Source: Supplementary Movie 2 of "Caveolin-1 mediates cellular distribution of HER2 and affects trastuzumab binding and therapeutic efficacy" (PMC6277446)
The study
Trastuzumab is a therapeutic antibody that binds the extracellular part of the receptor HER2 on tumour cells. The authors test whether caveolin-1, a protein of cholesterol-rich membrane domains (caveolae), affects where HER2 is in the cell and how trastuzumab binds. They use lovastatin, a cholesterol-lowering drug, as a pharmacological modulator of caveolin-1.

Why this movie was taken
It is the drug-treated half of a pair; Movie 1 shows control cells. Live BT474 human breast cancer cells were pre-treated with 25 µM lovastatin, incubated for 1.5 h with trastuzumab conjugated to the fluorophore indocyanine green (ICG), and imaged for about 2 h. Green is presumably trastuzumab-ICG; the colour is not stated. The first frame also has a grey image of the cells, absent from the last frame; its type is not stated. One panel, in a box frame with ticks. Printed clock 0:00:00 to 2:09:43; scale bar 20 µm. Frame interval not stated.

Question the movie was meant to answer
Where is the labelled trastuzumab in or on lovastatin-treated cells, and does its distribution change over about two hours?

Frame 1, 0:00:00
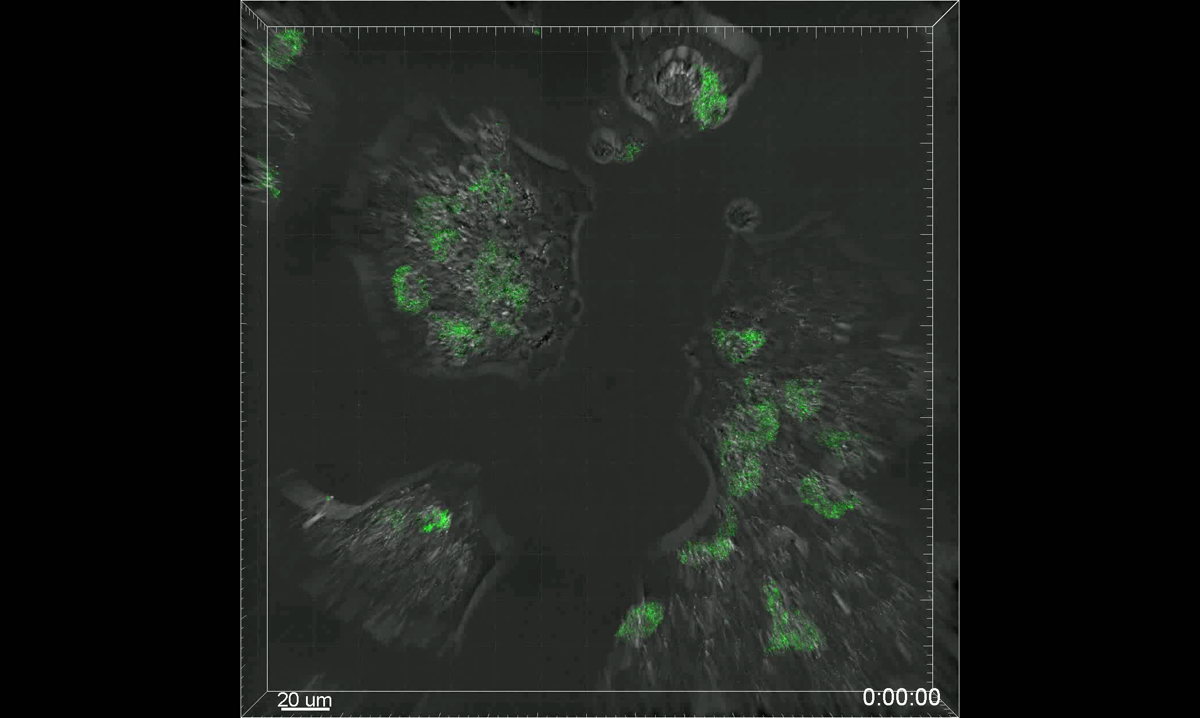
BT474 cells carry an amplified HER2 gene and crowd their plasma membrane with this receptor tyrosine kinase, which drives growth by pairing with other HER receptors. From other work, HER2 is internalised slowly and much of what enters recycles, so bound trastuzumab can remain at the surface, return to it or move on to lysosomes. Caveolin-1, which needs membrane cholesterol to build caveolae, may influence that balance; lovastatin blocks cholesterol synthesis at HMG-CoA reductase. The experiment asks whether antibody stays at the membrane or redistributes when this system is perturbed.

The cells grow as cohesive epithelial islands with thin, spread margins, plus a few rounded cells. After 1.5 h of loading, they already hold trastuzumab-ICG, so this is not the start of binding. The antibody signal is uneven: grainy patches and crescents, about 10–20 µm across, lie mostly inside the islands, while most of the thin free edges show little. One cell has a nearly closed ring around a dimmer centre, which could be antibody along the cell border or in vesicles around the nucleus. This view cannot separate surface from internal antibody, and without the control, the pattern cannot be attributed to lovastatin.

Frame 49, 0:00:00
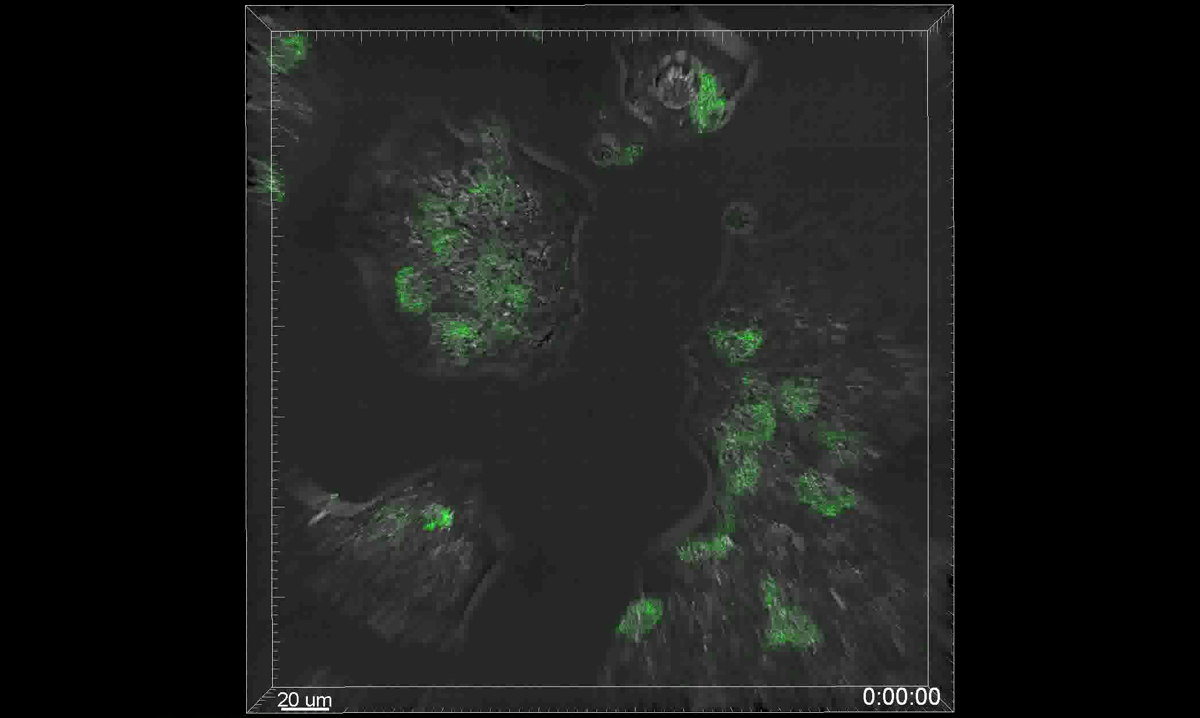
The cells have not moved on in time: the clock still reads 0:00:00, and the same islands, rounded cells and trastuzumab-ICG patches keep their relative places. The antibody has therefore not visibly been bound, internalised or released here. The slight shifts come from the rendered volume starting to tilt, so the fainter cell margins and the less open ring in the cell at the island's edge should not be read as retracting lamellae or antibody trafficking.

The tilt could help with the question left open earlier. Antibody held on HER2 at the plasma membrane should form a shell around a cell when seen from the side, whereas antibody in endosomes or lysosomes should appear as clusters inside it. The angle is still too shallow to tell these apart. The uneven loading between neighbouring cells remains the only firm observation, and it may reflect differences in HER2 level, antibody access or cell height.

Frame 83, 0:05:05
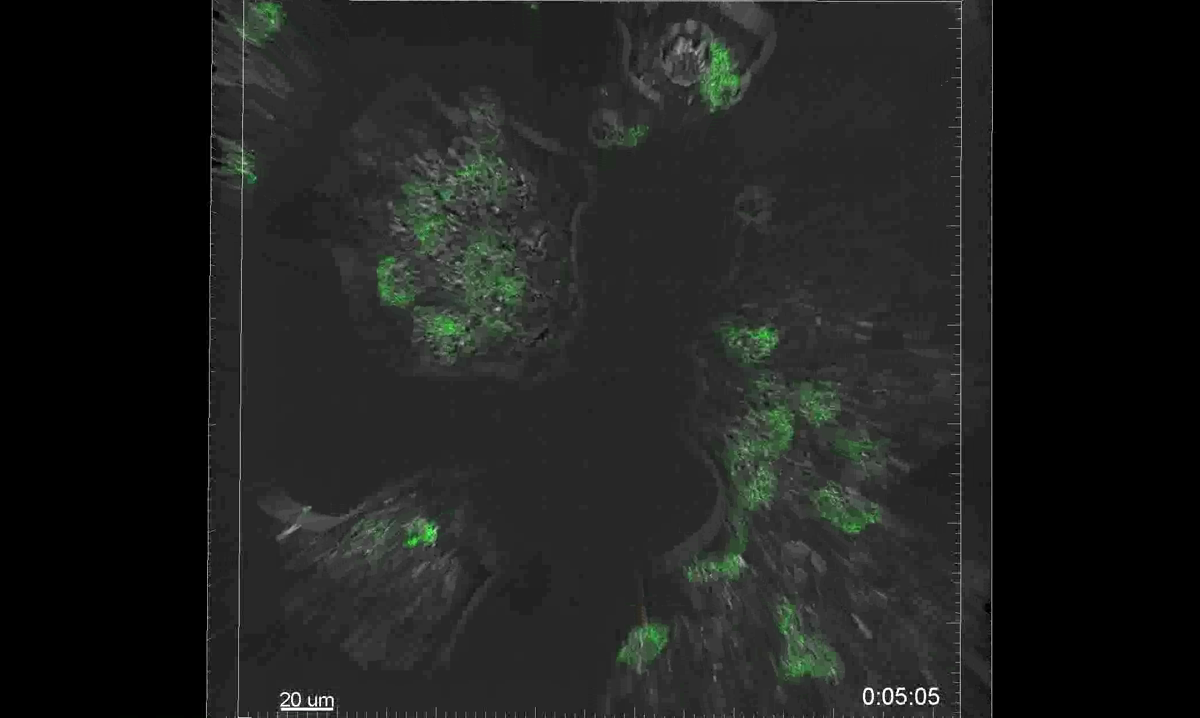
The cells are still being shown as first recorded, even though the clock has run to 0:05:05. The grain inside each trastuzumab-ICG patch is unchanged apart from the view turning and enlarging, because the cells are imaged only about every 5.4 minutes and the same recording is displayed in between. The apparent hold of every patch, the poorly loaded neighbours and the rounded cell with antibody along only one flank are therefore the starting state, not five minutes of stability, and nothing can yet be said about how fast antibody moves.

The sampling itself sets a limit on the biology. From other work, ligand-activated EGFR can enter cells substantially within minutes, whereas HER2 is confined to membrane protrusions and called endocytosis-resistant, although aspects of its trafficking are disputed [PMC7097966]. With 5.4 minutes between images, bulk redistribution can be followed, but single endosomes cannot be tracked. Antibody taken up during the 1.5 h loading could already be sitting in endosomes.

The tilt I hoped would help has stayed shallow, so surface and internal antibody remain unseparated.

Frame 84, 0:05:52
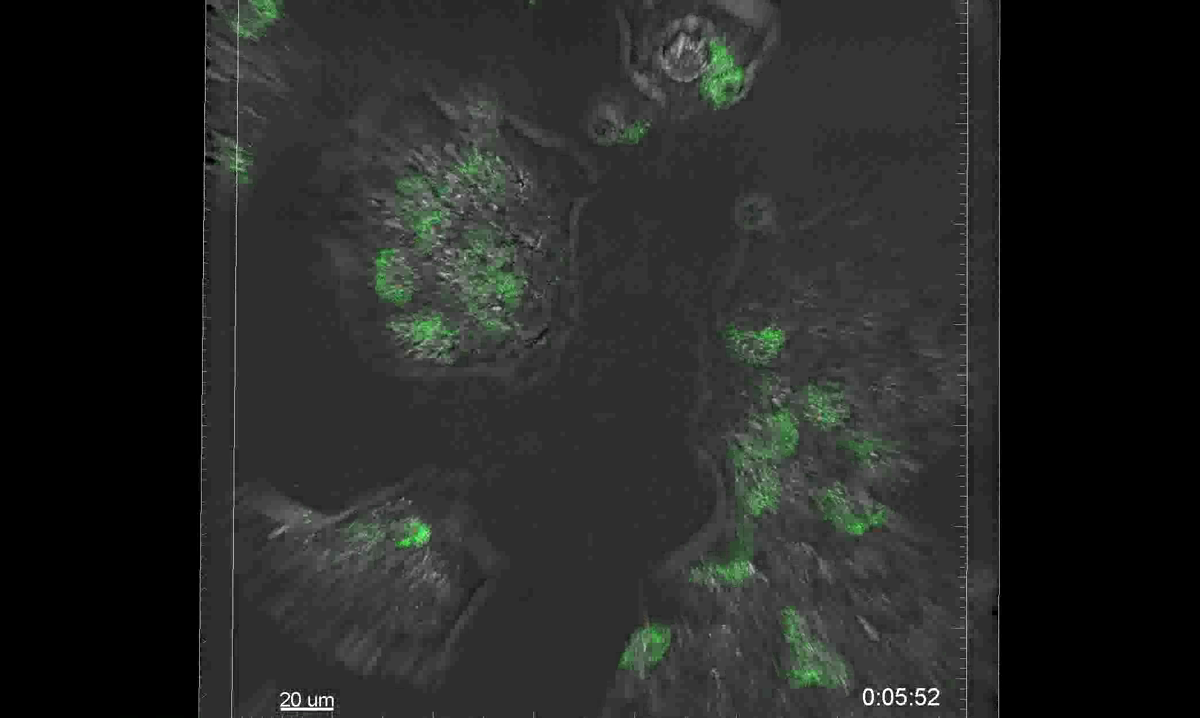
The cells are now seen in a second recording, about 5.4 minutes after the first, and they keep their trastuzumab-ICG where it was: the same cells are loaded, and no patch visibly spreads into a neighbour, empties or brightens beyond the grain. That is expected if the antibody is held by HER2 within each cell's own membrane and vesicles. Single endosomes can travel many micrometres in this time, and the fine grain does differ from the first recording, so the frames exclude only bulk redistribution, not traffic within the grain.

The cell at the island's edge still carries antibody as a crescent along its outward side around a dimmer interior, and the brightest cell of the lower island shows a similar partial rim. This fits antibody at the cell border, but vesicles around a nucleus could look the same. Streaks fanning out through the islands follow the projection of the volume, so they are not evidence of fibres or transport tracks.

I earlier assigned the flank signal to the rounded cell, but its rounded outline suggests it could belong to an adjoining cell.

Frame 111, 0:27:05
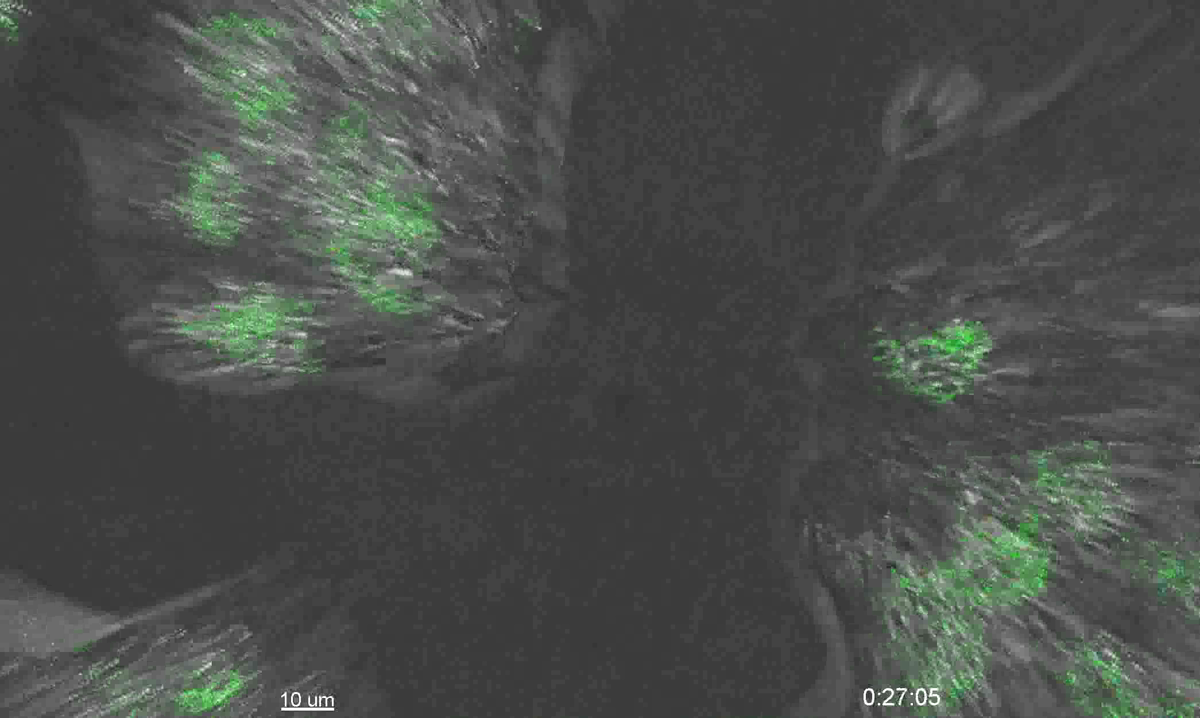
The cells still hold trastuzumab-ICG in the same places after another 21 minutes, with no visible net clearance or gathering of antibody into one compact spot. Against the scale bar, the isolated patch near the right island's edge stays about 22 by 15 µm, so its apparent growth is magnification.

From other work, this is long enough for membrane receptors to complete rounds of endocytosis and recycling. The steady pattern therefore fits either HER2 kept at the surface or balanced traffic between membrane and endosomes. If lovastatin slows HER2 uptake by disturbing caveolin-1, this is what one would expect, but slow HER2 turnover alone could give the same result.

The closer view shows that isolated patch as an uneven mesh with dim gaps, not a continuous outline, while the edge cell's crescent now looks like a filled, grainy patch. My membrane-rim reading is weaker, though the changed viewing angle could blur a rim. The small rounded cell beside the right island still shows almost no antibody.

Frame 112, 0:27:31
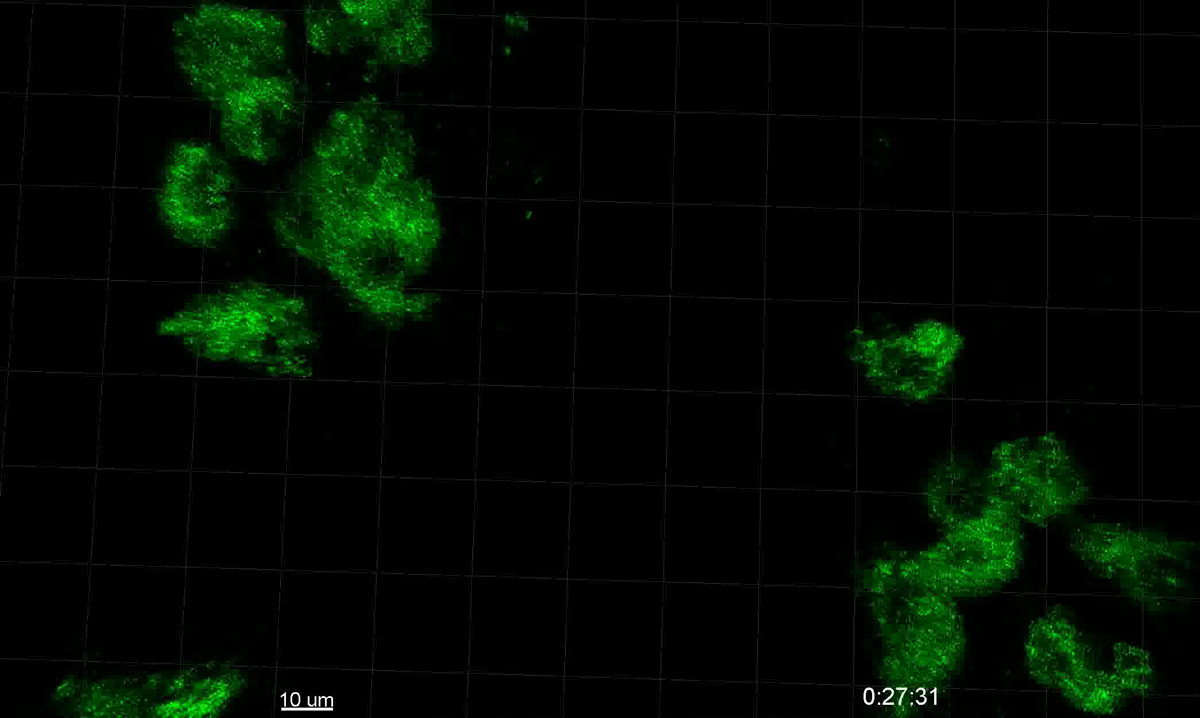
The cells have not taken up a burst of antibody here; they are displayed at the same recorded moment as in the last view, and only the grey cell image has been removed, exposing trastuzumab-ICG it had partly masked. Antibody now fills much of many cells rather than scattered patches, and a weakly loaded cell appears among brighter neighbours in the right island. My earlier "patches" and "mesh with dim gaps" therefore understated how much of each cell carries antibody.

Several cells show a broad band of signal around a dim centre: one at the left island's outer side, about 14 by 19 µm, forms a nearly closed C, and the isolated right-hand cell a ring with one brighter lobe. The dim centre is probably the nucleus, which the antibody would not enter. The band is thick and grainy, not a thin outline, so it could be folded or sloping membrane, endosomes around the nucleus, or both. The small rounded cell remains almost unlabelled, so loading does differ between cells.

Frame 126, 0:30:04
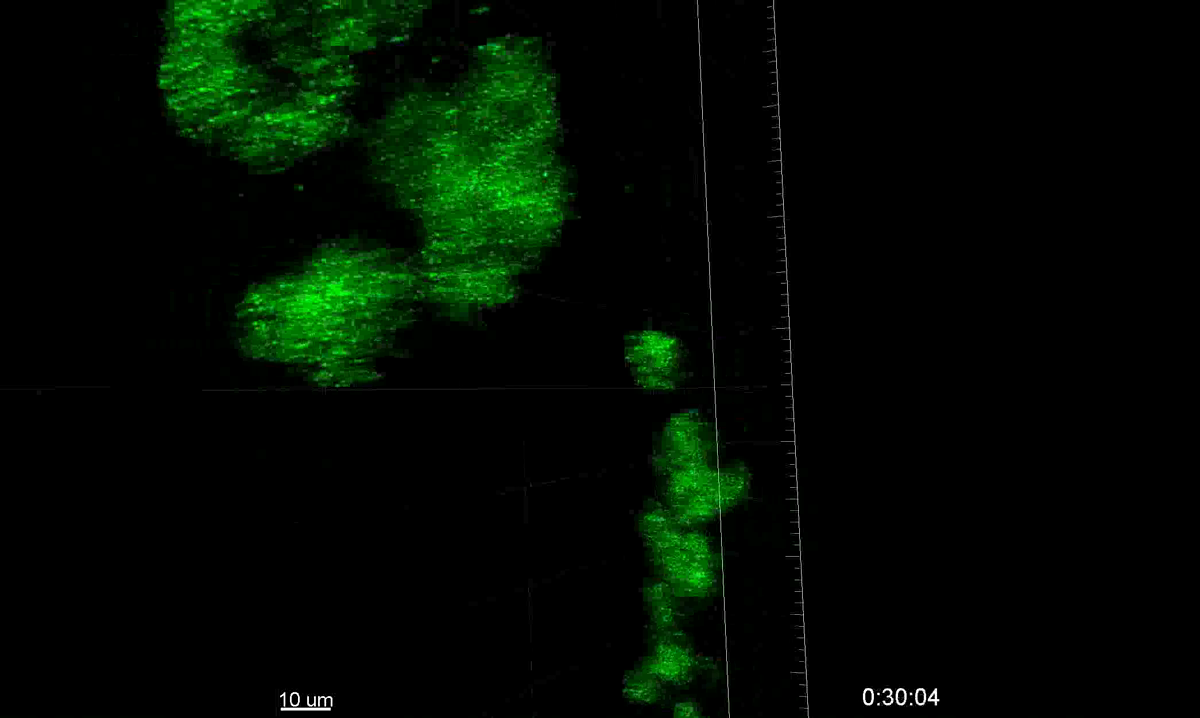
The cells are seen at a single recorded moment while the clock runs on, so no uptake or redistribution can be judged here; the volume swings toward a side view, and the right island's collapse into a narrow column is foreshortening, not contraction.

The turn does show how the antibody is arranged. The C-shaped cell of the left island becomes a closed, thick band around a dark centre that stays dark through much of the rotation, and a rounded hollow opens in the neighbouring cell cluster before overlapping signal hides it. Antibody therefore probably surrounds an excluded interior, most likely the nucleus. The band is broad and speckled, which fits HER2-bound antibody on sloping membrane, in cytoplasmic vesicles, or both. Poor depth resolution, seen as streaking at this angle, prevents a choice between them.

My earlier micrometre sizes are unreliable, because perspective enlarges near cells relative to far ones under a single scale bar.

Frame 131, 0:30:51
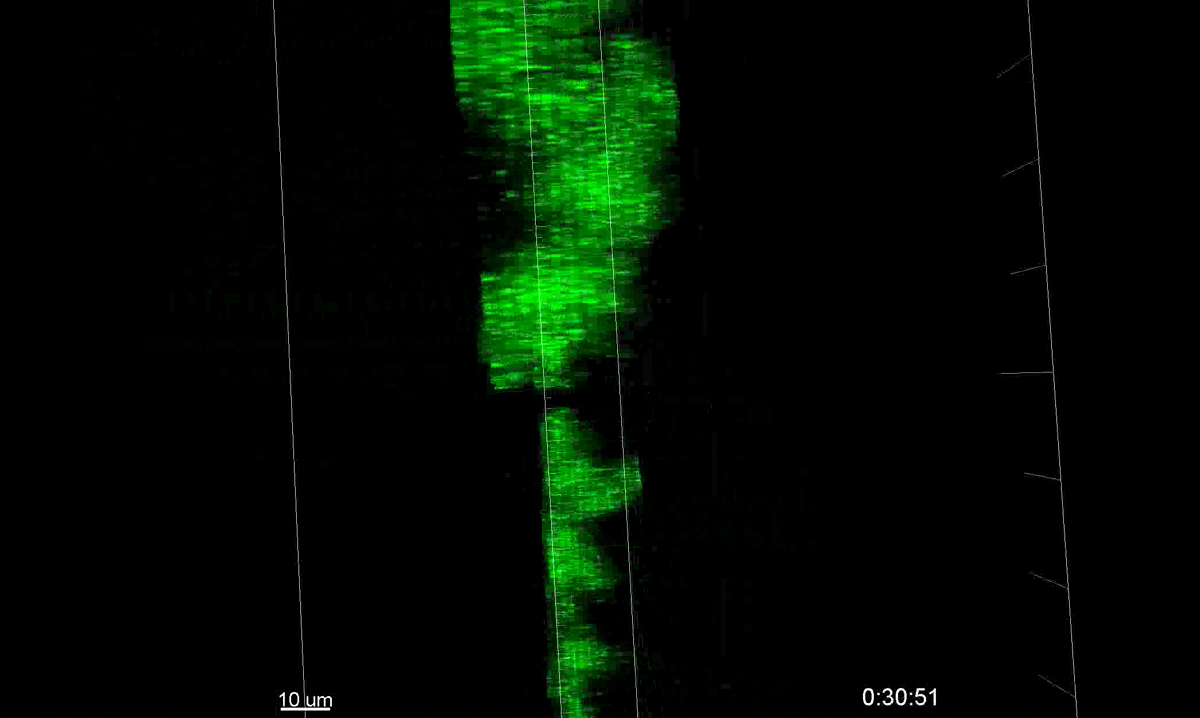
The cells are still displayed at the same recorded moment, and the nearly edge-on view now shows that trastuzumab-ICG spans much of the imaged height of each island. The right island has one straight face and a row of mounds on the other, as expected of adherent epithelial cells that sit flat on the substrate and bulge upward over their nuclei. The straight face is probably basal, but it lies along the edge of the box, so the stack may simply end there. The tallest mound also ends bluntly near the opposite limit and may be cut off.

Antibody is not confined to the flat side. However, no shell around a dark interior, and no separate internal clusters, can be seen. The streaks run along the depth axis, where blur merges upper membrane, lower membrane and vesicles, so the side view does not settle the surface-or-internal question as I had hoped. The brighter left island and its lost hollows reflect cells overlapping along the line of sight, not new uptake.

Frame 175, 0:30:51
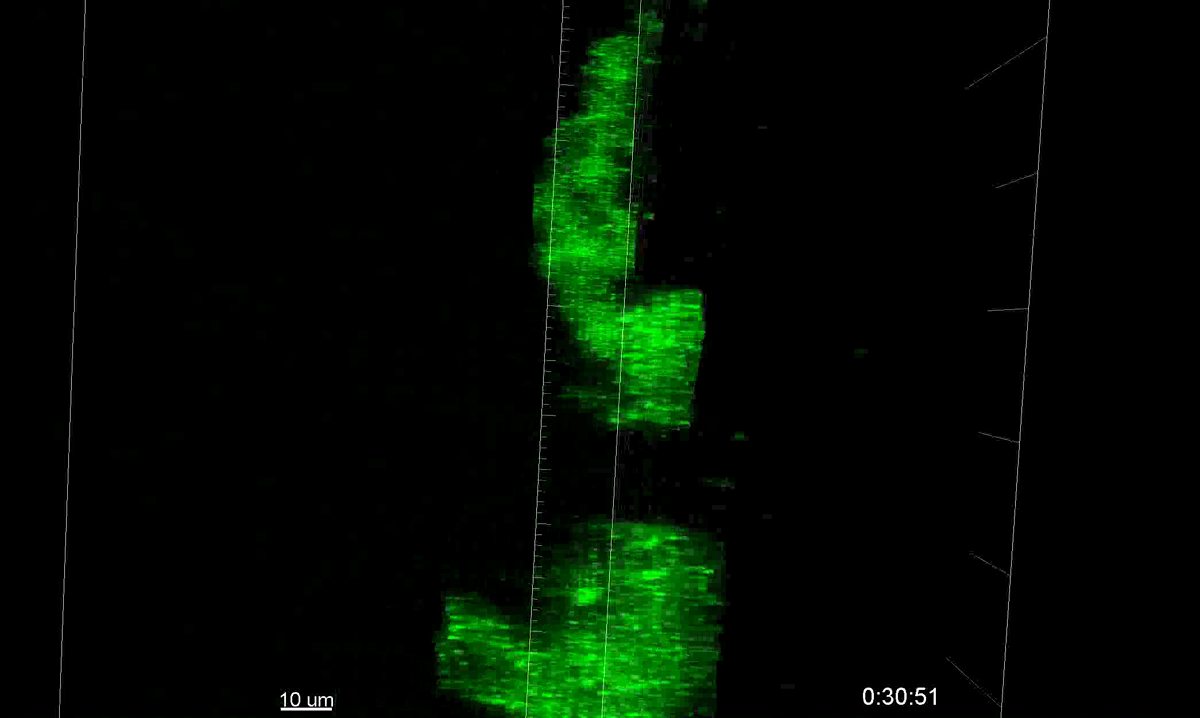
The cells have had no time to move or traffic antibody, because the clock stays at 0:30:51 while the volume turns about half a revolution. The changed outlines and brightness are one distribution of trastuzumab-ICG seen from other angles.

From what is apparently the opposite face, the ring-shaped cell again has a dark centre inside a thick, grainy band, and a neighbouring cell group has a smaller hollow. The antibody-poor interior therefore probably belongs to the cell, most likely its nucleus. If antibody coated the upper and lower membranes evenly, some signal should lie across that hollow from either face. Its weakness favours antibody concentrated along the cell's sides or in cytoplasm around the nucleus, unless the stack misses the cell's top or base, or thin membrane is too dim to show.

Edge-on again, the isolated patch and foreground island end in straight faces, so truncation remains possible and surface and internal antibody remain unseparated.

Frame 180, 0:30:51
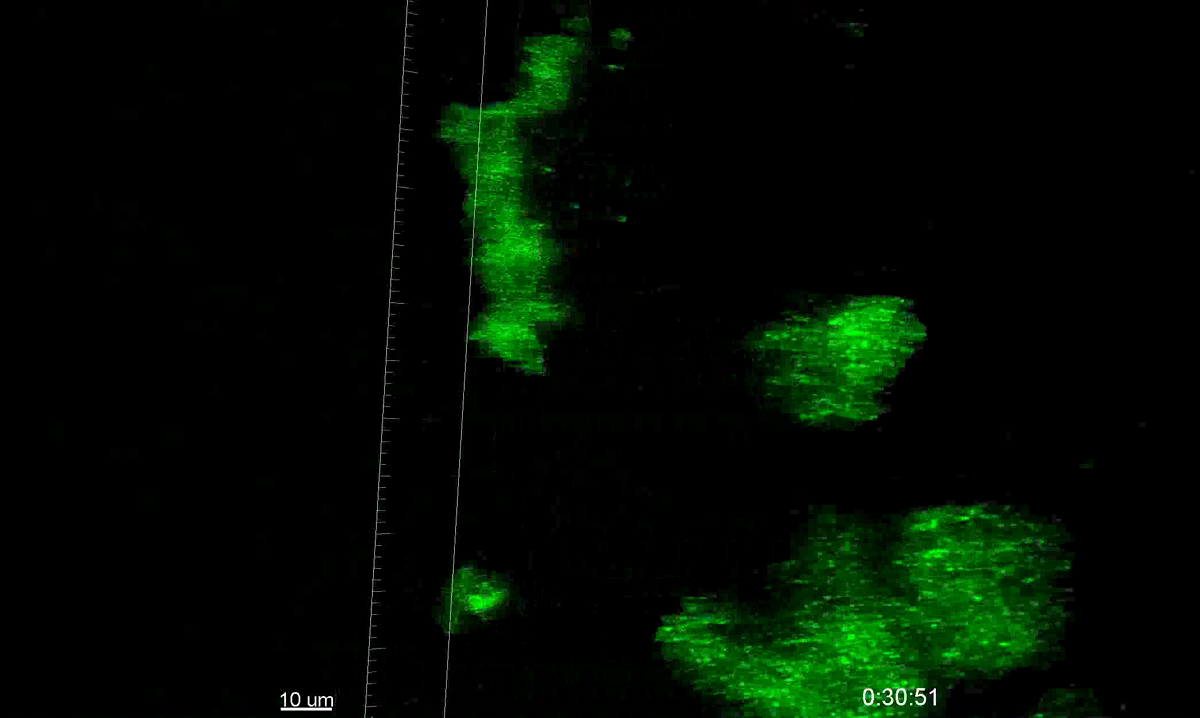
The cells do no biology over this step, because the clock is still 0:30:51; the turning volume separates cells that had overlapped along the line of sight. The upper island and the isolated labelled cell, which looked joined, now stand well apart. The foreground island resolves into a grainy lobe and a dimmer stretch beside it, so some of its uniform brightness was summed signal from several cells.

The compact bright spot that seemed to lie within that island belongs to a separate small body, which has one off-centre focus of trastuzumab-ICG inside a fainter halo. It could be a small or rounded cell with antibody gathered in vesicles or at one membrane patch, or a labelled fragment. Elsewhere, antibody stays spread as fine grain through each cell's profile, without a distinct shell or one dominant internal cluster, so surface and internal pools remain unseparated.

